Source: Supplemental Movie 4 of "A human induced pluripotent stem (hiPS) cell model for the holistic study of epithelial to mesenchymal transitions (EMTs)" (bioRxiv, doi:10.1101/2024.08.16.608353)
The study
The authors induce EMT in human iPS cells (WTC-11 line) by activating the Wnt pathway with the GSK3β inhibitor CHIR99021, starting from flat 2D colonies or hollow 3D lumenoids, and film the cells live to compare the process between culture geometries.

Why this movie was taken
It is the 2D PLF colony example of a set of three, one per condition, filmed at higher time resolution than the main dataset. The colony grew on glass coated with poly-D-lysine, laminin and fibronectin (PLF); dilute Matrigel was in the induction medium. Cells express mEGFP-tagged ZO-1, which marks tight junctions and outlines the apical faces of cells. Single panel: spinning-disk confocal, maximum projection of two Z-slices, denoised. Pseudo-colour shows ZO-1 intensity (dark blue low, through purple, red and orange, to white high). Frames are 3 min apart; the clock is hh:mm after EMT induction, from 20:48 to 21:24. Scale bar 10 µm.

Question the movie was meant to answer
What happens to the ZO-1 outlines of the cells' apical faces, in size, shape and arrangement, during this period after EMT induction?

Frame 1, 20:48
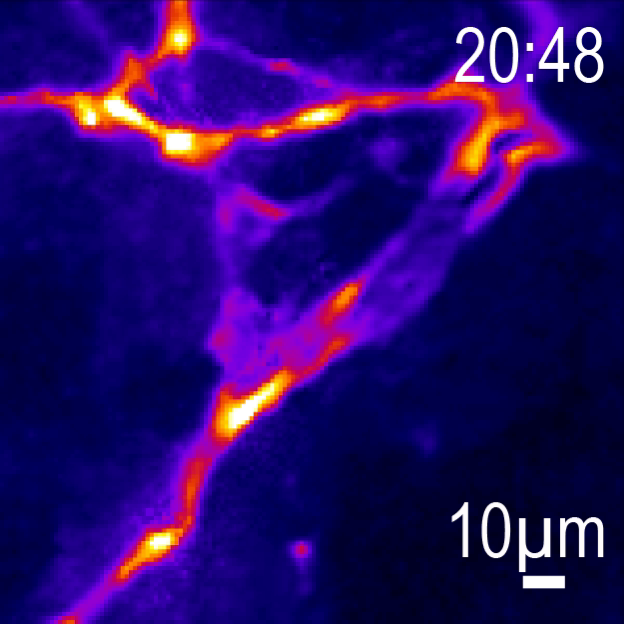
The cells here are human iPS cells, which normally form an epithelial sheet. Near the top of their sides, tight junctions seal each cell to its neighbours, and ZO-1 links the junction's membrane proteins to cortical actomyosin. mEGFP-ZO-1 therefore outlines each apical face, and in a settled epithelium the outlines make a continuous, fairly even mesh. CHIR99021 blocks GSK3β, which stabilises β-catenin and switches on Wnt targets that drive EMT. The movie asks how the apical outlines change size, shape and arrangement, and whether faces close, as cells give up that organisation.

Almost 21 hours after induction, the cells still share junctions, but the network is already irregular. ZO-1 is concentrated in thick, bright stretches and at vertices, separated by weaker stretches. Near the middle, a roughly triangular group about 110 µm across by the scale bar has strong ZO-1 on top but a broad, faint band along much of its diagonal side. That size may be up to threefold too large, because equally thick-looking junctions carry a bar three times longer in the companion films. Just above the upper border, ZO-1 outlines a smaller lens-shaped area, probably one apical face. Two separate strands run side by side at the triangle's far corner, perhaps flanking a narrow face or a splitting junction. Faint lines inside the triangle may be weak borders between several cells. The broad band could be junctions losing ZO-1 or a tilted membrane seen in projection. One frame cannot show whether these junctions are being dismantled, remodelled or pulled.

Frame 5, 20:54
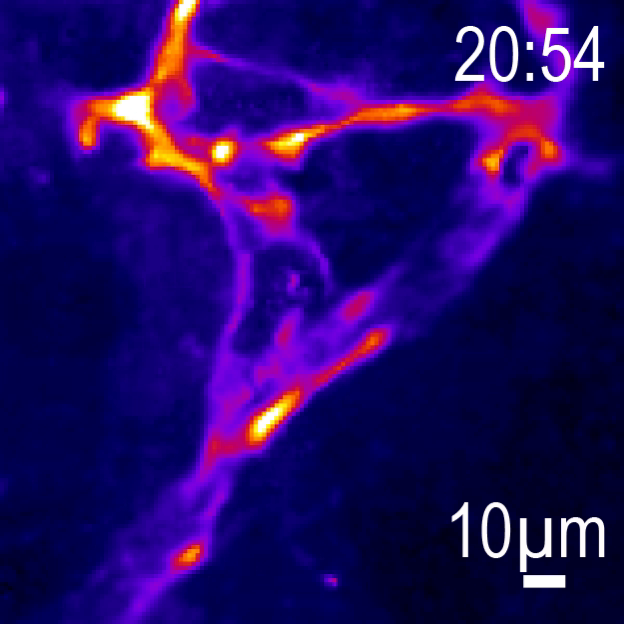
The cells are losing continuous tight-junction belts at several borders within minutes. The junction running left from the bright upper-left vertex disappears by 20:51, leaving a stub that is hooked by 20:54. From 20:51 to 20:54, the upper border of the triangular area opens a gap beside an isolated ZO-1 spot, and the strand below the triangle fades to faint threads around a few patches. Meanwhile, the paired strands at the far corner shorten into a small loop, as if the narrow space between them were rounding up.

This is probably too fast for Wnt-driven gene expression to be the direct cause. More likely, junctions already weakened during EMT are giving way under actomyosin tension, with ZO-1 gathering in the remnants. The upper-left vertex shifts toward the triangle, as recoil would predict, but other structures drift the same way. Tilting out of the two imaged slices could also hide a junction. The upper border's gap, with in-focus pieces on both sides, is better evidence of fragmentation.

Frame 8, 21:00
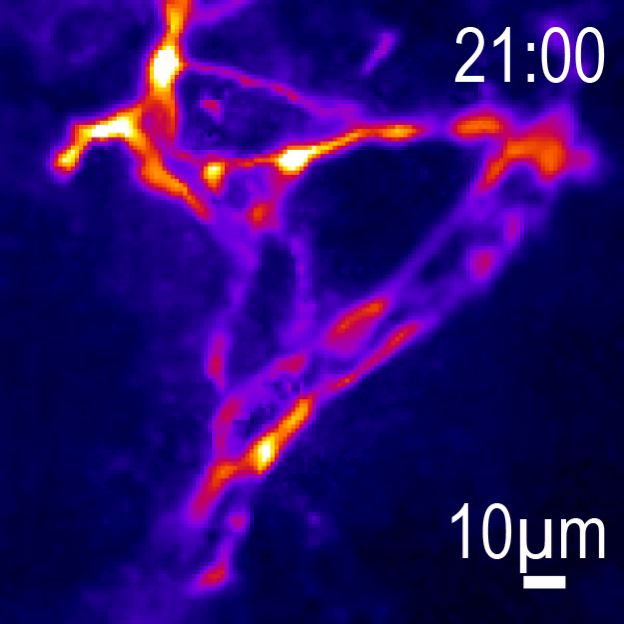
The cells are rearranging their tight junctions rather than simply losing them: some borders regain ZO-1 while others thin. The gap in the triangle's upper border is bridged by 20:57 and spanned by a thin line at 21:00, so my earlier reading of it as fragmentation was too strong. By 21:00 the same border has nearly lost ZO-1 at a new place, near the far corner.

Along the diagonal, the broad, faint band resolves into a thin inner line and a patchy outer one about 10 µm apart. They probably outline one or more narrow apical faces squeezed between larger neighbours, and the small loop, now open below, looks like the end of that strip rather than a space rounding up. The triangle's left-hand border fades into patches, then partly returns.

Such reversals within minutes suggest that ZO-1 is being redistributed under fluctuating actomyosin tension, although membranes tilting into and out of the imaged slices could contribute.

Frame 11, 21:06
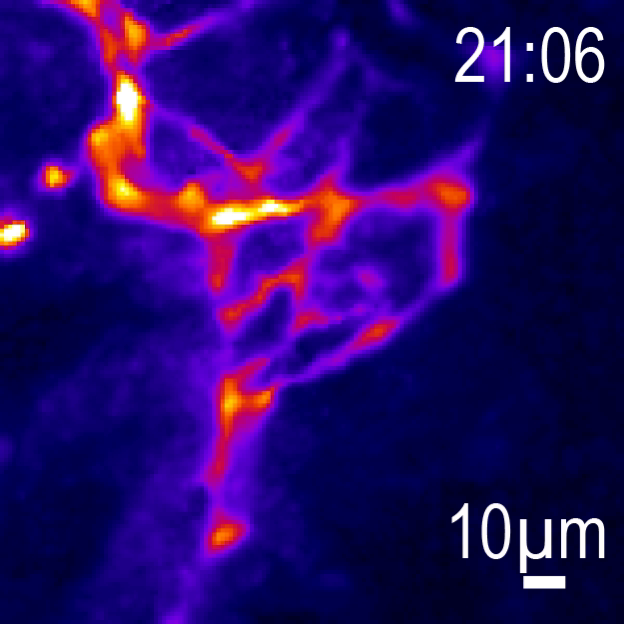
The cell group abruptly contracts: the area inside its junctions falls by about 40% between 21:03 and 21:06. Until 21:03 that area changes by less than about 10%, and ZO-1 refills the gap near the far corner. By 21:06 the distance from the left end of the upper border to the far corner has shortened by about 16%, and the distances from both of these to the lower tip by about a quarter. The network also shifts sideways, but a shift alone would not bring its corners together. Shared actomyosin tension probably draws the cells in, perhaps after an attachment outside the group gives way, though no such break is visible on the far side. So much changes in this single step that individual borders cannot be matched with certainty.

The triangle's interior now shows several small, irregular compartments, supporting the idea that it holds multiple apical faces. Some borders may look sharper because they have come into focus. The lens-shaped face just above loses roughly 40% of its area as its formerly straight upper border kinks toward the group. Faint strands radiate outward, as if neighbouring cells are being pulled.

On the left, the junction stub, already parted from one ZO-1 spot at 21:03, breaks away as isolated spots by 21:06. True fragmentation seems likely there even as other borders rejoin.

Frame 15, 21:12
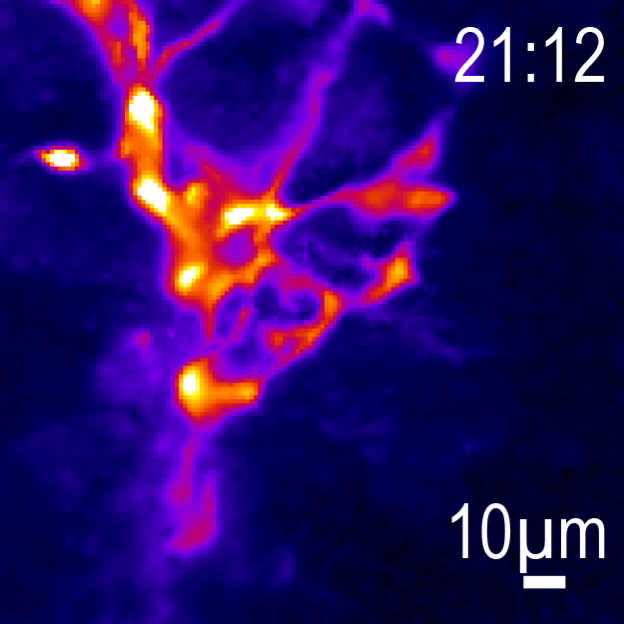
The cells now close down one apical face while the group as a whole contracts only slightly further, by about 8%. The lens-shaped face above the upper border, already reduced at 21:06, halves again by 21:09 and is a narrow wedge by 21:12, as its kinked upper border folds down onto the group. A compartment just under the same border, roughly 20 µm wide by the scale bar at 21:06, shrinks to a ring under 10 µm across. This looks like apical constriction. In mouse gastrulation, epiblast cells undergoing EMT shrink their ZO-1 outlines in pulses, out of step with their neighbours, before they ingress (PMC10171865); whether these cells leave the layer cannot be seen here. ZO-1 thickens around the small faces, probably because shrinking perimeters pack existing junction material together, although some borders may have moved into focus.

At the far corner, the side border separates from the upper junction by 21:09. Its lower piece retracts about 10 µm inward by 21:12, while the corner stays nearly in place, forked into two ZO-1 arms. This fits tension pulling a weak junction apart, and the gap has not resealed. The upper border narrows at 21:09 but holds.

The strand below the group fades as the vertex above it brightens and shifts sideways, so this is not one uniform inward pull.

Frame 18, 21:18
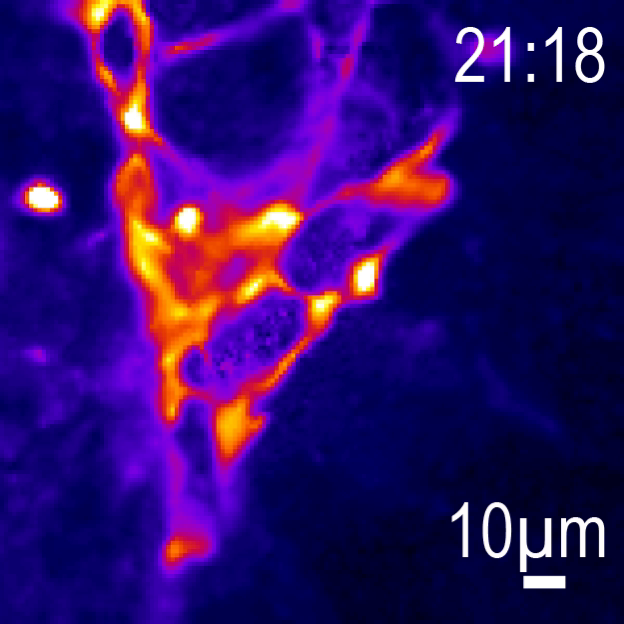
The cells are now reopening some apical faces while others stay squeezed, and the group's area regains roughly a tenth. In the upper left chain, two pressed-together ZO-1 strands part by 21:15 and ring an oval face about 8 by 16 µm by 21:18. The bright lower vertex also splits: one half joins the left border, closing the gap there, while the other moves away, leaving a narrow compartment between two faint strands that reach the lower tip.

Inside the group, the internal strand disappears and the irregular compartments give way to a smooth oval with a small loop at one end. Its rounded shape suggests evenly distributed line tension, though a border slipping out of focus could mimic merging. The face under the upper border narrows to a slit. The constricted lens-shaped face above does not reopen: a diffuse band of ZO-1 fills its place, and the large neighbouring face beyond it takes on a smoothly curved lower edge.

At the far corner a faint ZO-1 line now spans the gap, so the earlier separation was not final. On the left, the detached ZO-1 fragment stays isolated and compact, probably a true remnant of a lost junction.

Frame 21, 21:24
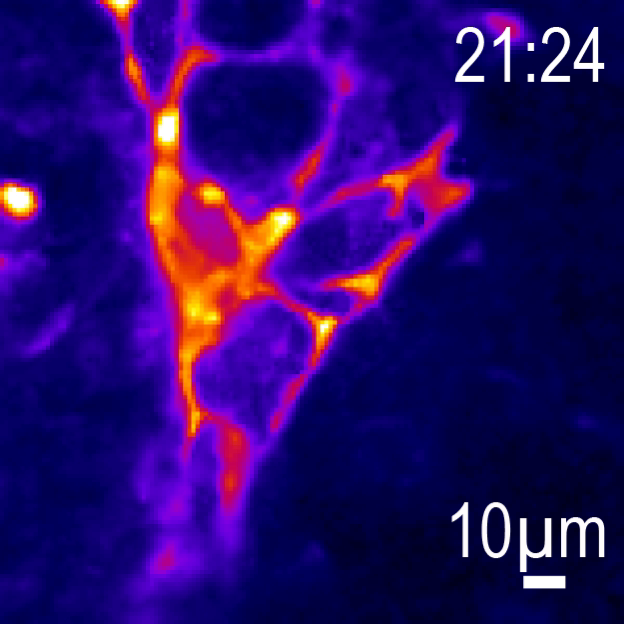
The cells are remodelling again: several squeezed apical faces appear to open while the lower tip loses ZO-1. In the crowded left half, small compartments give way to one oval face under the upper border, so the slit there was transient. Signal inside it stays high, perhaps from a tilted or domed membrane. The lower face absorbs its small loop by 21:21, then becomes larger and more angular, so the even tension I inferred was short-lived. Along the diagonal, the compact ZO-1 vertex spreads after 21:21 into a wedge reaching toward the far corner, beside a small new compartment. Above the group, ZO-1 now also outlines the top of the large neighbouring face, making it a rounded polygon roughly 35 µm across by the scale bar, while the lens-shaped face below it stays closed.

The left border moves about 7 µm toward the group, partly because the network as a whole shifts that way. The isolated ZO-1 remnant moves about 6 µm the opposite way, so it is probably mechanically uncoupled. Below, the paired strands break up and fade, through junction loss or defocus.

Over these 36 minutes, the group drops to about half its starting area and recovers to roughly two-thirds, while total ZO-1 signal shows no lasting fall. Its outlines shrink, reopen and fragment unevenly, consistent with fluctuating tension on weakened junctions rather than steady, uniform dismantling.

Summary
In these human iPS cells, tight junctions join neighbouring apical faces, and ZO-1 links them to contractile actomyosin. CHIR99021 activates Wnt signalling and drives EMT over many hours, but the changes here take minutes, so they probably reflect mechanics acting on an already altered epithelium.

At 20:48 the cells share an irregular network around a triangular group. By 20:54 several borders have lost continuous ZO-1, yet some gaps close again by 21:00. Between 21:03 and 21:06 the group contracts abruptly, losing about 40% of its area, while the left-hand junction is reduced to isolated spots. From 21:03 to 21:12 a lens-shaped apical face above the group constricts to a narrow wedge and does not visibly reopen; the far-side border also separates. By 21:18 a faint line spans that separation and other faces reopen. At 21:24 the group has recovered to roughly two-thirds of its starting area, with dense ZO-1 on the left and weakening junctions at the lower tip. Fluctuating actomyosin tension would explain this, although myosin and force were not imaged.

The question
The movie answers this partly. The apical outlines become unequal and unstable: one face closes (21:03 to 21:12), others shrink and reopen, and shapes change between angular, slit-like and oval (21:06, 21:18, 21:24). The arrangement goes from a broad triangle with weak internal borders (20:48, 21:00) to crowded compartments with thick ZO-1 (21:18, 21:24). Some junctions break (left-hand side, 21:06), whereas others rejoin. Total ZO-1 signal shows no lasting fall, so ZO-1 is mostly gathered rather than lost. This resembles mouse gastrulation, where cells constrict their ZO-1 outlines in pulses, out of step with neighbours, and ingress within 25 to 90 minutes (PMC10171865); ingression itself is not visible here. Two projected slices cannot always separate loss from defocus or tilt. Lengths follow the scale bar, which may overstate them up to threefold; the percentages do not depend on it. One colony region over 36 minutes cannot establish a 2D-specific effect or show EMT completion.

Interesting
First, the group contracts suddenly after little change in its outline, and neither companion film (2D colony or 3D lumenoid) shows so large a change in one step. An attachment outside the group may have yielded, or myosin may have pulsed. I am confident of the contraction but not the cause. Imaging myosin and adhesions faster, with laser cuts or ROCK inhibition, would distinguish these.

Second, ZO-1 gaps can close within 3 to 9 minutes. Junctions may be repairing while the membranes stay in contact; confidence is moderate, because focus could contribute. Full-depth imaging with membrane and occludin markers, plus a permeability tracer, would test whether the seal really opens.

Third, a compact ZO-1 body persists after the left-hand junction breaks up, and ZO-1 also fills a squeezed face by 21:24. The body could be a junction remnant, a condensate or a tiny constricted apical face; the broad signal could be a domed membrane or non-junctional ZO-1. Confidence in these identities is low. Photobleaching, 3D imaging and co-labelling for claudin and apical markers would help.

